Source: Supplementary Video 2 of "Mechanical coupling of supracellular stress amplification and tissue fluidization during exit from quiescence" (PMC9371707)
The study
The authors make confluent monolayers of HaCaT keratinocytes quiescent by removing serum, give serum back, and study cell movement and mechanical forces in the sheet.

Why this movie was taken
It is part of the basic description of whole sheets after serum is returned. HaCaT cells carrying mCherry-Histone H2B (nuclear marker) fill a round well of a 96-well plate, about 7 mm across; serum depletion was 48 h in the matching figure. Imaging: widefield, 4x objective, four tiles per frame, one image every 16 min. The printed clock runs from 0 to 1520 min; 0 is probably serum return. Three panels show the same well, axes in µm. Left: cell flow, with red arrows that are probably velocity vectors from particle image velocimetry, over a blue image probably showing the cells. Middle: cell density, purple (0.0005) to yellow (0.0035 cells/µm²). Right: sheet thickness, blue (3 µm) to red (12 µm), calculated from density rather than measured directly.

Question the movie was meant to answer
Do cells in the sheet move after serum is returned, in what pattern, and do density and thickness change across the well?

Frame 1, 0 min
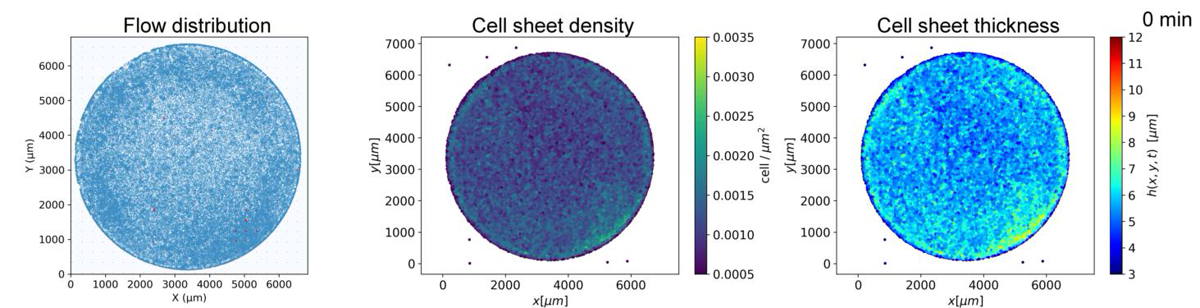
The HaCaT keratinocytes form a confluent epithelial sheet that fills the well, so no cell faces a free edge as it would at a wound. In such sheets, cadherin junctions couple each cell's actomyosin cortex to its neighbours, while integrin adhesions grip the substrate, so traction by one cell can pull on many others. Serum depletion should have pushed the cells into quiescence, with cycling and migration turned down. Returning serum supplies growth factors and lipids that, in other work, reactivate ERK signalling, actin remodelling and cell-cycle entry. The experiment asks whether that chemical signal, without any wound, makes the sheet move, and whether movement redistributes cells.

At the start the sheet is nearly still: only a few scattered velocity vectors appear, too small and isolated to show coordinated flow. The H2B-marked nuclei are spread unevenly. Most of the sheet holds about 0.001 to 0.0015 cells/µm², roughly 700 to 1000 µm² per cell, with the centre sparsest and a crowded crescent along one stretch of the wall reaching about 0.002 or more. That crescent was probably left by uneven seeding. Estimated thickness is about 5 to 6 µm, rising to 8 or 9 µm there, but it is calculated from density and so is not independent evidence that cells are taller.

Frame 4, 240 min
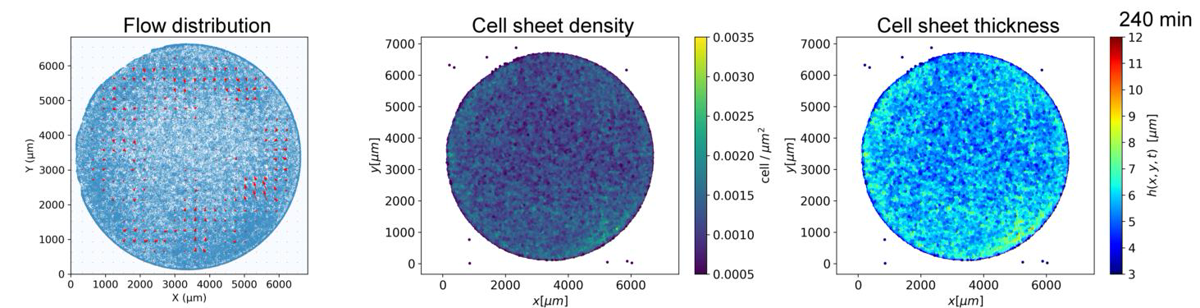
The keratinocytes are starting to move together, hours after serum probably returned. At 80 min the few mid-sheet vectors are isolated and do not persist, so they are probably tracking noise, but a small cluster of neighbouring vectors already lies inside the wall. More such groups appear by 160 min, and by 240 min they have widened into a patchy ring inside the wall while the sparse centre stays nearly still. The longest, best-aligned group lies inward of the crowded crescent, but it appears only at 240 min and points obliquely rather than straight inward, so it is weak evidence that the crescent leads.

The lag is probably not a wait for traction. In a companion field from the same study, traction jumps within about 16 min of activation, as many small scattered patches, and stays high for some three hours. Cells here may likewise pull early but in uncoordinated directions, and need hours to align. Why the outer zone leads is unclear: its denser cells may be better coupled, or crowding may push them toward sparser areas. Uncoordinated movement in the centre could average out.

The crescent has become slightly less dense and more diffuse, consistent with crowded cells beginning to spread out. Density elsewhere barely changes, so there is no sign of growth by division.

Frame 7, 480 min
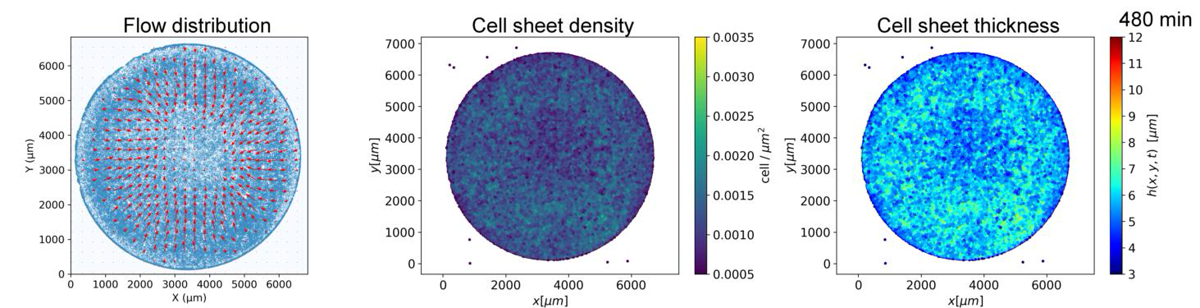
The keratinocytes have organised into one converging flow, with cells around almost the whole circumference moving toward the centre. The patchy ring becomes nearly continuous by 320 min, its vectors then lengthen and align radially, and by 480 min only a small central zone is nearly still. The moving zone's inner boundary advances roughly 1 mm in 4 h, faster than keratinocytes usually crawl. This suggests that movement is recruited from cell to cell, probably through junctional tension and, as in other epithelia, ERK activity, although slower central motion could be missed.

The flow redistributes cells: the crescent disperses, the zone along the wall thins, and an intermediate ring becomes slightly denser while the centre stays sparse. Estimated thickness follows by calculation. Rim loss with inner gain fits transport better than division. The near-symmetric flow weakens my earlier emphasis on the crescent; the wall or the broader outer-to-centre density gradient may set direction. Pushing from behind and active crawling remain indistinguishable here.

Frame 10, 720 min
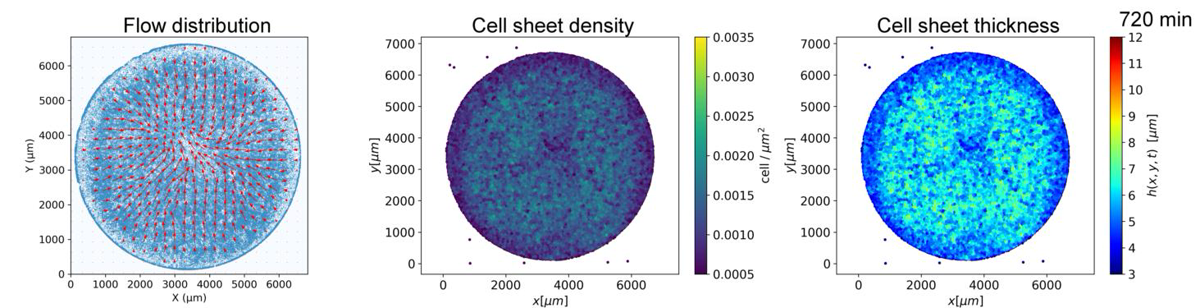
The keratinocytes now move as one sheet, because the still centre has been recruited too: its quiet zone shrinks by 560 min and is gone by 640 min. Opposing inflows do not simply cancel there. Central cells join an oblique stream across the middle, converging slightly off-centre, probably because neighbours align their polarity and one side's stream prevails.

Transport continues to reshape the sheet. The outer zone thins around the whole circumference to about 0.001 cells/µm² or less, the interior fills to roughly 0.0014, and the sparse centre shrinks to a small patch. Summed over the well, cell number stays near 41,000, within 2% of the start, so the interior gains what the rim loses and net division adds little. That balance implies mean inward flow of 20 to 25 µm/h at mid-radius, an ordinary crawling speed for these cells, but only about half that beside the wall, so the sheet is probably being stretched there.

Most of the flow now runs from sparse rim to denser interior, so the crowding or outer-to-centre density gradient I suggested earlier cannot be sustaining it. Two drives could: persistent, polarised crawling, which other work supports in restimulated HaCaT sheets (PMC6131553), or contraction of the coupled sheet as a whole. The frames do not separate them.

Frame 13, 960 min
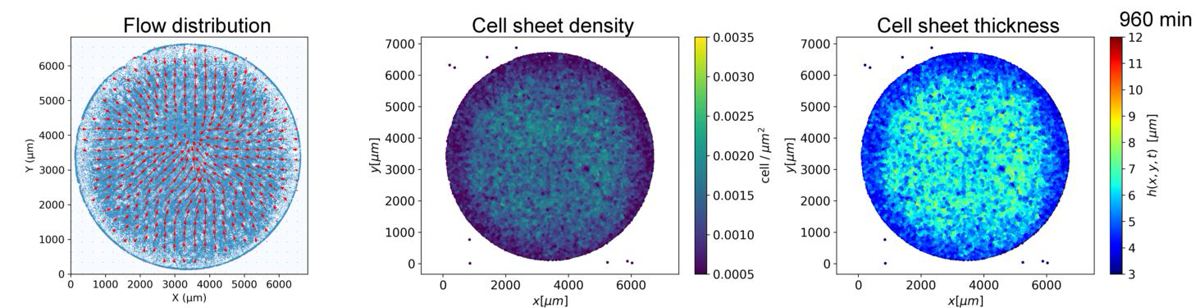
The keratinocyte sheet is now compressing itself: cells still stream inward from all sides after the interior has filled. The sparse central patch shrinks by 800 min and is essentially gone by 960 min. The oblique stream straightens into a nearly radial convergence, so the one-sided prevalence I described was temporary.

The interior now averages about 0.0015 cells/µm², locally up to 0.002, while the depleted rim widens and falls to about 0.0007 to 0.0008. Central cells therefore occupy roughly half the area of rim cells. They are probably taller, but the calculated thickness rises less than in proportion to density, about 6.5 against 4.5 µm, so it does not assume constant cell volume. Most rim cells probably remain attached and stretched, though a pinprick gap opens beside the wall at 960 min.

Filling the centre has not stopped the flow, which still runs at about 25 µm/h at mid-radius. This argues further against movement down a density gradient and for a drive within the cells, polarised crawling or sheet-wide contraction. Vectors shorten on one side of the convergence point by 960 min, perhaps because opposing streams meet or crowding begins to resist. Total cell number still has not risen, so rim loss accounts for the interior gain without net division.

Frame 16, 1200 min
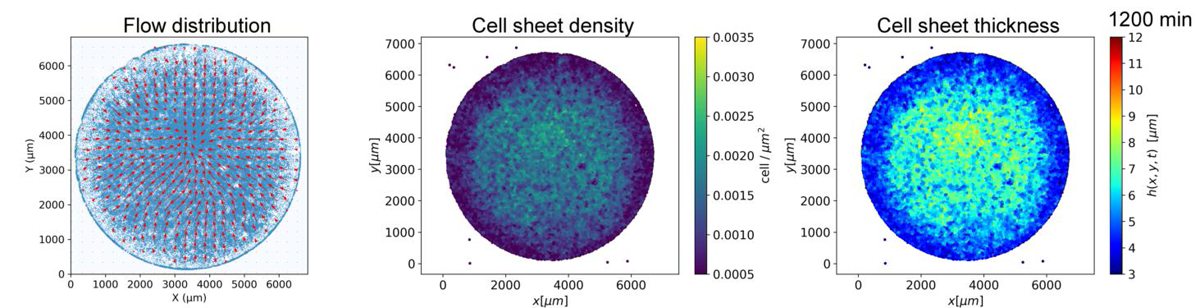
The keratinocytes are still compressing the interior, and they now pile up most where the opposing streams meet. A diffuse crowded patch forms beside the convergence point, slightly off-centre, by 1120 min and strengthens by 1200 min, reaching about 0.002 cells/µm² or more and a calculated 8 to 9 µm. The rim stays depleted and its inner border moves further inward.

The stretched rim is beginning to tear. The pinprick gap enlarges to roughly 0.1 mm at 1040 and 1120 min, leaving a strip of cells on its wall side and moving slightly inward with the sheet. It nearly closes by 1200 min, when a shallow dent appears in the margin close by. Local tension probably exceeds cell-cell adhesion there, although very flat cells with widely spaced nuclei could mimic a gap.

Two small cell-poor spots inside the sheet drift about 0.13 to 0.16 mm inward in 4 h, or 33 to 40 µm/h. They act as natural tracers, supporting bulk transport of intact neighbourhoods. That drift is several times slower than the earlier inward spread of movement, so movement was recruited faster than cells travelled.

Mean inward flow at mid-radius eases to 20 to 22 µm/h. Crowded cells may resist compression, stretched rim cells may pull back, or the serum-induced drive may be fading. Total cell number is unchanged, so division does not explain the peak.

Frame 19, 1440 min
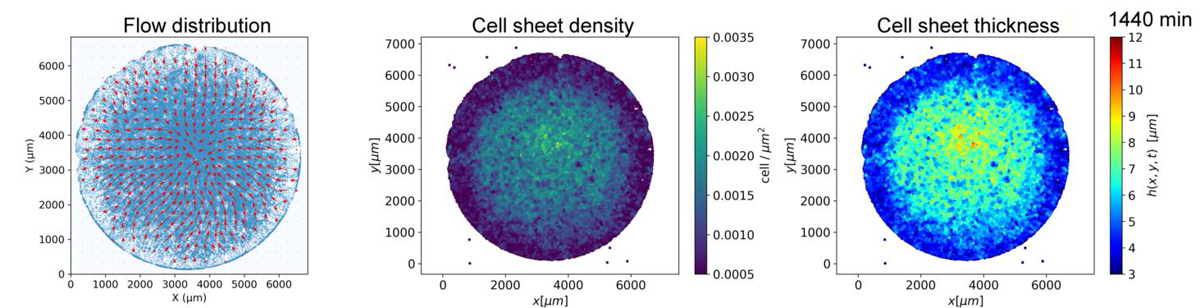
The keratinocyte sheet is still contracting inward, and its overstretched margin is giving way in more places. Cell-free gaps along another stretch of the rim, barely detectable at 1200 min, become clear by 1360 min, while the dent near the first tear deepens into a notch more than 0.1 mm deep by 1360 min and the margin becomes scalloped by 1440 min. Inward pull has probably exceeded local adhesion to the wall, substrate or neighbours. Cell death could contribute, and very flat cells with widely spaced nuclei could mimic some gaps. These new free edges cannot have started the flow, which preceded them by many hours.

The central crowd tightens to about 0.0025 cells/µm² locally, with a calculated thickness of about 9 µm, so resistance there has not stopped compression. The flow is slowing, however: mean inward speed at mid-radius falls to about 15 µm/h from 20 to 22 µm/h in the previous 4 h. The outermost rim hardly thins any more, staying near 0.0007, while the zone just inside it still loses cells. The tracer spots drift another 0.12 mm, slightly less than before, so they slow less than the sheet average. Total cell number stays within 2% of the start, so transport, not division, still builds the peak.

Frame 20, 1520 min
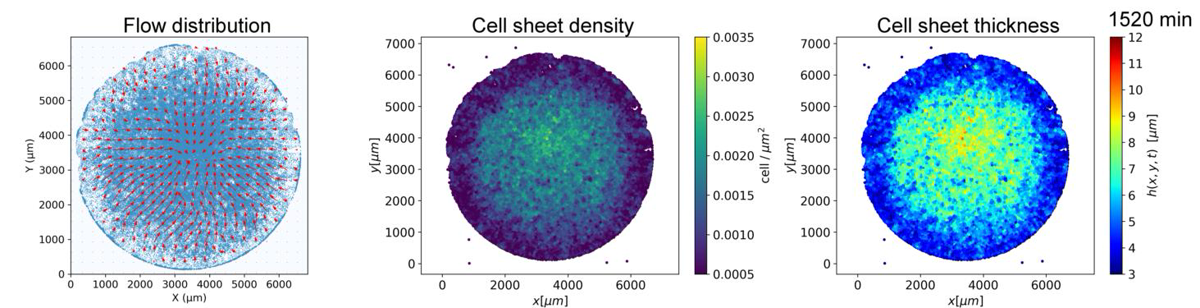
The keratinocytes are still drawing the sheet inward as the movie ends, but the central crowd now broadens more than it intensifies. Densely packed neighbourhoods occupy more of the interior, while the peak stays near 0.0025 cells/µm², with a calculated thickness of about 9 to 10 µm. Crowded central cells may be starting to resist further compression, so that arriving cells pack around them, but 80 min is too short to establish a ceiling.

The vectors remain radial and convergent. Of the two cell-poor tracer spots, one shifts slightly inward and the other shrinks nearly in place, as if neighbours are closing in on it. The gaps beside the wall persist, and tiny new ones appear within the thin rim near the notch, consistent with stretched cells separating from each other as well as from the wall.

Without an initial wound, the sheet has moved collectively from rim to centre after serum return, leaving the middle two to three times denser than the margin.

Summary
A confluent HaCaT sheet works as a mechanically coupled tissue: junctions link each cell's actomyosin to its neighbours, while substrate adhesions allow traction. In earlier work on these cells, the serum response needs EGF-receptor signalling (PMC6131553). At 0 min the sheet is nearly still, sparse centrally and crowded in a crescent along the wall. A small moving group appears inside the wall by 80 min; more groups form a ring by 240 min and a radial inflow by 480 min. The quiet centre is recruited by 640 min, first into an oblique stream that becomes a nearly radial convergence by 960 min. Mean inward flow peaks at about 25 µm/h, and cells keep compressing an already filled interior. A crowded patch forms near the convergence by 1120 min. The depleted rim first tears at 960 to 1120 min; flow then slows to about 15 µm/h, gaps and a notch spread through 1440 min, and by 1520 min the crowd broadens. Polarised crawling aligned through junctions and contraction of the whole sheet are both possible drives; neither forces nor signalling is shown.

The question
Yes: after a lag of a few hours the cells move collectively from rim to centre, without an initial wound. The 480, 960 and 1520 min frames show this clearly. Density changes clearly too: the interior rises from about 0.0011 to 0.0017–0.002 cells/µm², locally 0.0025, while the rim falls from about 0.0012–0.0013 to 0.0007 (0 versus 1520 min). Total cell number stays near 41,000, within 2%, so this is transport, with no net growth. That fits mitosis starting only 25–30 h after serum in earlier work (PMC6131553). Thickness is answered only partly: it is a straight-line function of density and adds no independent evidence. This movie alone has no serum-free control. In a companion movie from the study, a starved well left without serum barely changes over 1600 min, while another restimulated well brightens about twofold at its centre and dims near its rim. That supports serum as the trigger, though still from few wells.

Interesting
First, the moving zone's boundary advanced inward about 1 mm in 4 h (240 to 480 min), whereas cell-poor tracer spots later drifted only 0.12–0.16 mm in 4 h. Movement may spread by tension or ERK activity. Confidence is moderate, because uncoordinated central motion would not show and the two measurements are hours apart. Test with single-cell tracking, an ERK biosensor and α-catenin depletion.

Second, inflow continues up the density gradient after the centre fills, and the rim opens gaps. In a companion field, traction jumps soon after activation and has largely fallen by the time coordinated flow is under way here. Efficient flow may therefore need aligned rather than strong pulling. Confidence is low, because the field is small and is a different preparation. Test with traction microscopy across a whole well, Rac or myosin inhibition, stronger rim adhesion and a death marker.

Third, the crowded patch forms off-centre, roughly across the well from the original crescent, then shifts back toward the middle. Seeding asymmetry may bias where streams meet. Confidence is low: the companion restimulated well also crowds off-centre, but not opposite its own brightest stretch of rim. Test with deliberately asymmetric seeding and differently shaped wells.

